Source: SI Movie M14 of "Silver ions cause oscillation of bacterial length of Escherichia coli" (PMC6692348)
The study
The authors film live Escherichia coli by time-lapse microscopy to follow the shape and length of single cells with or without silver ions (Ag+, 60 µM), and measure cell length frame by frame.

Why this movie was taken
It is one example from the negative control, with no Ag+ in the liquid medium or the agarose pad. The strain is K12 Δhns carrying a plasmid for H-NS fused to mEos3.2, but the imaging is phase contrast, so no fluorescent marker is shown; bacteria are dark on a grey background. Cells lie under a 1% agarose pad made with growth medium, at room temperature, 100x objective. It is a single-panel crop around one bacterium, with parts of neighbouring cells at the edges. Methods give 8 s between frames and 160 nm per pixel as acquired; it is not stated whether this file keeps every frame or the original pixel size. No clock is printed. The length of the black scale bar is not stated.

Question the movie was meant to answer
How does the length of an individual bacterium change over time without silver ions?

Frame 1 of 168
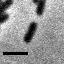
The bacterium at the centre is a single *E. coli* rod, held still under a growth-medium agarose pad without silver. Its shape is set by the peptidoglycan wall, which turgor keeps stretched. In *E. coli* generally, MreB-guided synthesis inserts new wall along the cylinder while the poles stay nearly inert, so a growing cell lengthens at almost constant width until FtsZ directs a septum at midcell. Its chromosome lacks *hns*, and a plasmid supplies the nucleoid-organising protein H-NS as an mEos3.2 fusion, which phase contrast does not report.

Length can therefore report two things: slow growth, or a faster loss of length if the cell lost water or its envelope failed. This control shows what length does without Ag+, giving a baseline for silver-treated cells. At room temperature growth should be slow; if all 168 frames were kept at 8 s, the movie covers about 22 minutes, probably only part of a cell cycle.

For now the cell appears intact: it is uniformly dark, as expected of dense, retained cytoplasm, and straight, about three times longer than wide. No midcell constriction is resolved, so it is probably not in late division. One image cannot show whether it is growing. Neighbours at the edges are similarly dark.

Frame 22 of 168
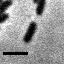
The cell holds its length, width and darkness over this interval, about 2.8 minutes if every 8 s frame was kept. Its poles shift only slightly, back and forth, and the neighbours wander with it, so this is probably drift or focus rather than growth.

That stability does not mean wall synthesis has stopped. If this cell doubles in roughly two to three hours at room temperature (my guess for this strain and medium), it would lengthen by only 1–2% here, a few tens of nanometres in a cell a few micrometres long. That is well below the 160 nm acquired pixel, so slow elongation and arrest look the same so far.

The frames do argue against a fast, sizeable loss of length: the cell neither shortens nor pales, as marked water loss or leakage of cytoplasm would probably cause. Its envelope therefore appears to retain its contents under the pad, and no midcell constriction has appeared.

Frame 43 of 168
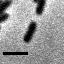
The cell still holds its length, straight form and dark, dense interior, with no lasting change over these roughly 2.8 minutes (if every 8 s frame was kept). Its outline narrows and blurs slightly from frame to frame, but these variations come and go, so they do not indicate shrinkage or a forming septum.

Over about 5.6 minutes, wall insertion at the doubling time I guessed would have added some 2–3%. Averaged over neighbouring frames, the gain is 0.2%, uncertain by about 0.3%. The cell is therefore elongating more slowly than that, or not at all: lateral wall synthesis is probably running very slowly, as it might in a cell still adjusting to the pad or to room temperature.

The longer stability also makes a gradual loss of water or cytoplasm less likely. Turgor and the wall are probably close to balance in the silver-free pad, with no sign of a marked osmotic response. The visible parts of the neighbours also stay dark and keep their shape.

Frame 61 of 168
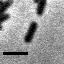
The central cell shows almost no growth, and no shrinkage or division, over this interval, about 2.4 minutes if every 8 s frame was kept. Small sideways shifts are shared with its neighbours, so the sample or stage is probably drifting rather than the cell moving itself.

The gap between this cell and the neighbour beyond its upper pole is less affected by shared drift. Elongation of either rod would tend to push the facing poles together, yet the gap stays within its flicker. After about 8 minutes the cell averages only about 1% longer than at the start, where my guessed doubling time would give 3–5%. Wall insertion is therefore very slow so far, or only just resolvable.

The edge cluster does change: from about frame 48 another rod end pokes into view beneath its lowest visible cell, while the cell above it stays put. That rod is growing, pivoting or being pushed by cells out of view, so some cells here may be more active than the central one.

The central cell stays dark and midcell unpinched, so it probably retains its cytoplasm and has not reached visible constriction.

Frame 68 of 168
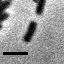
The cell does not measurably lengthen, shorten or divide over this interval, just under a minute if every 8 s frame was kept. At my guessed doubling time, wall insertion would add only about 10–20 nm in that time, so the unchanged length says nothing new about whether the cell is growing.

The lower third of the rod looks briefly notched partway through, but its side is straight again in the next frame. A real septum is built by inward wall synthesis, which takes minutes and would not be expected to reverse in seconds. This notch also lies away from midcell, where FtsZ normally assembles, so it is probably noise or focus, as is the squarer look of the lower pole now.

The cell and its neighbours drift slightly together, and the gap to the upper neighbour stays much the same. The interior remains dark, with no sign of lost cytoplasm.

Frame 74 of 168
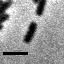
The central cell still does not measurably lengthen, shorten or begin to divide over this interval, about 48 seconds if every 8 s frame was kept. Both its poles shift slightly the same way as the facing pole of the upper neighbour and the clustered cells at the edge, so this is shared drift. Wall growth would instead move the cell's two poles apart.

The lower pole, which looked squared off, is rounded again in the very next frame and stays so. This supports the earlier reading of noise or focus, since a cross-linked peptidoglycan cap would not be remodelled within seconds.

About 9.7 minutes have now passed. My guessed doubling time would give 4–6% in total, but the cell averages only about 1% longer than at the start, so its wall has been growing much more slowly than that. The rod end that entered below the edge cluster has meanwhile come further out, at roughly 0.1 µm per minute. The central cell's steady darkness and width again give no sign of water loss or leakage.

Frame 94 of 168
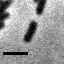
The central cell now begins to elongate. Over these roughly 2.7 minutes (if every 8 s frame was kept) it gains about 3%, some 0.1 µm, and it averages nearly 4% longer than at the start. Single frames flicker by almost as much, so the gain shows only when several are averaged. The gap to the upper neighbour narrows by several percent for the first time, mainly because the cell's upper pole advances. Turgor-stretched wall with new peptidoglycan inserted along the cylinder would lengthen like this, with little change in width.

Length had been almost flat before about frame 75–80, so this looks like a start or speeding up of growth rather than a constant slow rate. The cell may be recovering from mounting or cooling: after a downshift to 20 °C, *E. coli* O157:H7 cultures lag about 18 minutes before growing on (PMC4057180). Nothing here reports the cause.

The lowest cell in the edge cluster keeps protruding, while the cell above it barely moves, so shared drift does not explain it. It may be elongating, or pivoting or being pushed by cells out of view. The central cell stays dark and unconstricted.

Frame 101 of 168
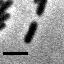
The central cell probably goes on lengthening in this interval, just under a minute if every 8 s frame was kept, though the step is close to frame-to-frame flicker. Averaged over nearby frames it is now about 5% longer than at the start, most of it gained in the last three minutes or so. Both poles, the upper neighbour's facing pole and the edge cluster also shift downward together, which is drift. Because growth and drift add, the lower pole moves a little further than the upper one, as expected if new wall between them pushes the poles apart.

The lowest cell in the edge cluster mostly shifts together with the cell above it here, with at most a slight further advance, so its separate protrusion is not clear over so short a time.

One side of the central cell dips faintly near midcell in the latest frame. FtsZ-driven constriction would narrow both sides and persist, so this is not yet evidence of a septum. The cell stays dark, with no sign of lost cytoplasm.

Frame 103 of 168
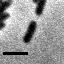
The central cell keeps its length and shows no constriction over this interval, about 16 seconds if every 8 s frame was kept. At its recent pace, wall insertion would add only some 10–15 nm, too little to see, so this neither supports nor weakens the elongation under way. Both its poles shift sideways in the same direction as the upper neighbour and the edge cluster, which again fits shared drift.

The faint dip near midcell is no longer visible, and that side of the cell is nearly straight. Septal wall built inward by the FtsZ-directed machinery would not be expected to disappear within seconds, so the dip was probably noise or focus rather than early division.

The cell's edges and interior look slightly greyer now, but the neighbours soften too. A small focus change explains this better than leakage from one cell, and the unchanged length gives no sign of water loss.

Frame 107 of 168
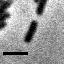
The central cell does not measurably lengthen, shorten or begin to divide over this interval, about 32 seconds if every 8 s frame was kept. At its recent pace, wall insertion would add only some 20–30 nm, less than the flicker at its blurred poles, so an unchanged look here does not mean growth has stopped. Averaged with nearby frames, it remains about 6–7% longer than at the start. The cell also jumps sideways with the upper neighbour and the edge cluster making the same move, so this is stage or sample jitter rather than motility or growth.

The interior is evenly dark again, so the slight greying noted earlier did not last. Cytoplasm lost through a damaged envelope would not be regained within seconds, which supports focus over leakage. The upper pole now looks flatter and ragged, as the lower pole did earlier; without persistence, this is not evidence that its wall has changed shape.

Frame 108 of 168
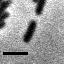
The central cell shows no real change in length, shape or division state over this single step, about 8 seconds if every frame was kept. Even at its recent pace, wall insertion would add well under 10 nm, so any small difference in apparent length comes from its soft-edged poles. The cell, the upper neighbour and the edge cluster all move sideways together, as in the earlier stage or sample jitter.

The upper pole, which looked flat and ragged, is rounded again. As at the lower pole earlier, a cross-linked peptidoglycan cap would not be expected to reshape and recover this fast, so the flattening was probably noise or focus. The interior stays dark and midcell unpinched, with no sign of lost cytoplasm or a septum.

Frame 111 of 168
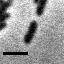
The central cell continues its slow elongation, although over this interval, about 24 seconds if every 8 s frame was kept, growth alone would add only some 20 nm. Its outline reads a few percent longer in the last frame, most of which must be flicker; averaged over nearby frames it is about 7% longer than at the start. The cell, the upper neighbour and the edge cluster all shift the same way, which fits the earlier drift. The gap to the upper neighbour looks a little narrower in the last frame, and averaged over nearby frames it is now about 15% narrower than at the start. Drift shared by both rods cannot close it, so growth of the central rod probably accounts for most of the change.

One flank of the cell now looks finely ragged and its interior patchier. Plasmolysis, where water loss pulls the cytoplasm off the wall, could make a rod uneven, but it would probably also leave pale gaps or a shorter cell. Neither is seen, and the upper neighbour turns patchy in the same frame, so noise or focus is more likely.

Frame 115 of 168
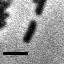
The central cell does not measurably add length, shorten or begin to divide over this interval, about 32 seconds if every 8 s frame was kept; at its recent pace growth would add only about 30 nm, hidden by flicker. It stays about 8% longer than at the start. The gap to the upper neighbour flickers from frame to frame but remains clearly narrower than early on, which still supports elongation of the central rod. The central cell, the neighbour and the edge cluster move together, which again fits sample or stage jitter.

The ragged flank and patchy interior even out in the next frame, supporting noise or focus over plasmolysis. A small bump then appears on the opposite flank near midcell in one frame and is gone in the next. A bleb, where membrane bulges through a weakened wall, would probably last longer, so this too is likely noise.

The cell stays dark and unpinched, with no sign that its envelope is losing cytoplasm or building a septum.

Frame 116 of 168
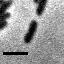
The central cell does not measurably lengthen, shorten or divide over this single step, about 8 seconds if every frame was kept. Even at its recent pace, wall insertion would add well under 10 nm, so the matching length says nothing about growth. The cell, its upper neighbour and the edge cluster all move sideways together by a similar amount, which again fits stage or sample jitter.

One flank now dips slightly near midcell, making the rod look faintly bent, while the opposite flank stays smooth. An FtsZ-guided septum would draw in both sides over minutes, and earlier one-sided dips vanished within frames, so this is probably noise or focus unless it persists. The outlines of the central cell and the upper neighbour also look crisper together, which points to focus rather than a change in either envelope. The interior stays dark, with no sign of lost cytoplasm.

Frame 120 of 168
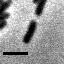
The central cell is clearly longer than at the start, by about 9% or 0.3 µm after some 16 minutes (if every 8 s frame was kept), even though this interval of about 32 seconds adds too little to see by itself. Almost all of that gain came after about frame 80, so the cell has moved from near-constant length into steady elongation. Its width changes little, as expected when turgor stretches a wall that receives new peptidoglycan along the cylinder.

The extra dip near midcell that made it look bent is gone in the very next frame and does not return, so it was noise or focus rather than a septum or a new bend in the wall.

The cell, the upper neighbour and the edge cluster all shift the same way by a similar small amount, which again fits drift. The gap between the two rods is now about 20% narrower than in the early frames, in keeping with the longer cell. The dark interior gives no sign of lost cytoplasm.

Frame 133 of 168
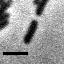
The central cell elongates measurably in this interval, by about 4–5% (some 0.17 µm) in about 1.7 minutes if every 8 s frame was kept, and is now about 14% longer than at the start. The gain builds up over many frames, so it is not just the ragged poles of the last one. Inserted wall is moving the two poles apart, and the gap to the upper neighbour narrows further. At 8 s per frame this pace would double the cell in under 40 minutes, fast for room temperature. A brief dip in the lower half of one flank is gone again by the next frame examined, unlike a septum. The cell stays dark, apparently retaining its cytoplasm.

The neighbours rearrange too. The upper neighbour tilts by several degrees while its facing pole hardly moves. The lowest cell in the edge cluster advances by roughly 0.3 µm beside its stationary neighbour, a displacement shared drift cannot explain. That is several times what one cell of this size should add by wall insertion at room temperature, so pivoting or pushing by crowded neighbours probably contributes, though most of the cluster is hidden.

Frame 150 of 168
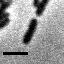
The central cell continues to elongate, now faster: it gains about 6%, roughly 0.25 µm, in about 2.3 minutes (if every 8 s frame was kept) and is about 22% longer than at the start. Its poles move apart in opposite directions, the upper one further, and the gap to the neighbour narrows while that neighbour's facing pole hardly moves, so shared drift does not explain it. MreB-guided wall insertion under turgor would produce lengthening like this, with little change in width.

The gain is steady across the interval, so ragged poles did not create it. Taken at 8 s per frame it would double the cell in under half an hour. *E. coli* O157:H7 in rich medium takes about 77 minutes at 20 °C (PMC4057180), so either the frames kept in this file are more than 8 s apart, or the pad was warmer than that; the movie cannot say which.

The cell stays dark and unpinched, with no sign of lost cytoplasm or a septum. The upper neighbour tilts slightly more, and a second rod beside it comes into view. The lowest cell in the edge cluster has drawn level with the one above it and stops protruding further.

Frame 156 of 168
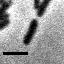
The central cell keeps its greater length, about 23% above the start, but does not clearly add to it over about 48 seconds if every 8 s frame was kept. Its recent pace would have added about 2%, so growth may have paused briefly; more likely, the softer focus at the end trims the apparent poles and hides it. Both its poles, the upper neighbour's facing pole and the edge cluster all shift slightly downward together, so this movement is mostly drift. The gap between the two rods stays narrow. The persistence of the gain fits inserted peptidoglycan, which would not be lost within seconds.

The cell looks faintly bent near midcell in some frames and straighter in others, as in earlier flickers, so neither a septum nor a lasting bend is shown. The cell and its neighbours soften together at the end, which fits focus better than loss of cytoplasm.

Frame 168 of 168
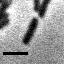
The central cell lengthens again over these final 1.6 minutes (if every 8 s frame was kept), by about 4%, and ends about 28% longer than it began. Its poles move further apart, and the gain rises across the interval rather than in one blurred frame, so turgor-driven elongation has continued to the end. The cell and its neighbours look slightly thinner and softer in the last frames, probably focus. The bent look comes and goes, so no new lasting bend or septum formed.

The upper neighbour's facing pole slides sideways past the central cell's tip as that neighbour swings back by several degrees, and the rod beside it extends further into view. These crowded neighbours are probably growing, pivoting or being pushed; the closing gap therefore reflects both rods here. The edge cluster shows no lasting shift.

Across the movie, about 22 minutes if every frame was kept, this silver-free cell shows no sustained shortening, marked loss of dark cytoplasm or division: its envelope apparently stays intact while it passes from almost no growth into clear, sustained elongation.

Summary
An *E. coli* rod lengthens when turgor stretches its peptidoglycan wall and, as known from other work, MreB-guided synthesis inserts new wall along the cylinder while the poles stay inert (PMC6052060). Measured in every frame, this silver-free cell elongates clearly, by about 28% over 168 frames (about 22 minutes if every 8 s frame was kept), but not at a constant rate. It was almost unchanged up to about frame 75 (gain about 1% in the first 10 minutes), began to lengthen around frames 75–90, was about 9% longer by frame 120 (about 16 minutes), and gained the remaining two thirds by frame 168. Its width changed little.

At 8 s per frame, the mean rate corresponds to a doubling in about an hour, the first 10 minutes to almost none, and the last third to a doubling in roughly half an hour. The cell stayed dark and formed no lasting constriction, so it apparently kept its cytoplasm and had not reached visible division. Nearby rods also advanced into view and pivoted.

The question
Without silver, this bacterium gets longer and never shows sustained shortening. In frame 1 it is clearly shorter than the scale bar (about 0.85–0.9 of its length); in frame 120 it is nearly as long, and in frame 168 longer (about 1.1). Because the bar is fixed in the image, drift cannot produce this. Single-frame flicker is only about 1%, and the gap to the upper neighbour halves over the same frames.

The movie answers the direction of change clearly but the absolute rate only partly: the kept frame interval is unstated, and the bar's length is not given. If the acquired scale was kept, the bar spans 4 µm and the cell grows from about 3.4–3.5 to 4.3–4.5 µm. A companion movie (M13) shows another rod elongating steadily, by about 14% in 120 frames. In companion movie M11, whose condition I cannot confirm, a rod pales and loses length, so a failure of that kind would have been recognisable here. One cell cannot represent the population or show what silver does.

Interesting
1. Elongation is nearly absent up to about frame 75 and then sets in and speeds up; a single constant rate fits far worse. The change itself is well supported; the cause is not. The cell may have been recovering from mounting or cooling: cultures of *E. coli* O157:H7 shifted from 35 to 20 °C lag about 18 minutes (PMC4057180), though single cells shifted to 14 °C slow down without an immediate arrest (PMC13336770). Measuring many cells after different waiting times and logging pad temperature would test this.

2. The final rate looks too fast for room temperature: about half an hour to double at 8 s per frame, against about 77 minutes for O157:H7 in rich medium at 20 °C (PMC4057180) and about 80 minutes for the rod in M13 on the same assumption. The frames may be further apart than 8 s, at least late in the file, or the pad may have warmed. Loss of *hns* slowed growth in O157:H7 (PMC1560139), so it would not explain a fast rate. Frame time stamps would settle it.

3. The lowest rod in the edge cluster emerges from about frame 48, advances steadily until about frame 140 and then stops level with its neighbour. The upper neighbour tilts by over ten degrees and later swings back as the rod beside it extends into view. Displacement relative to other cells is fairly certain; its cause is not. Neighbours may be growing, pivoting or pushing one another. A wider field with tracked outlines would separate these.

4. The cell reaches about four times its width without visible constriction. Averaged frames show midcell only 2–3% narrower relative to the rest of the rod than at the start, which focus could produce. It may simply be before division, or its division timing may be altered in Δhns cells carrying the H-NS fusion; that link is speculation. Longer movies with labelled FtsZ, alongside wild type and unfused H-NS, would test it.

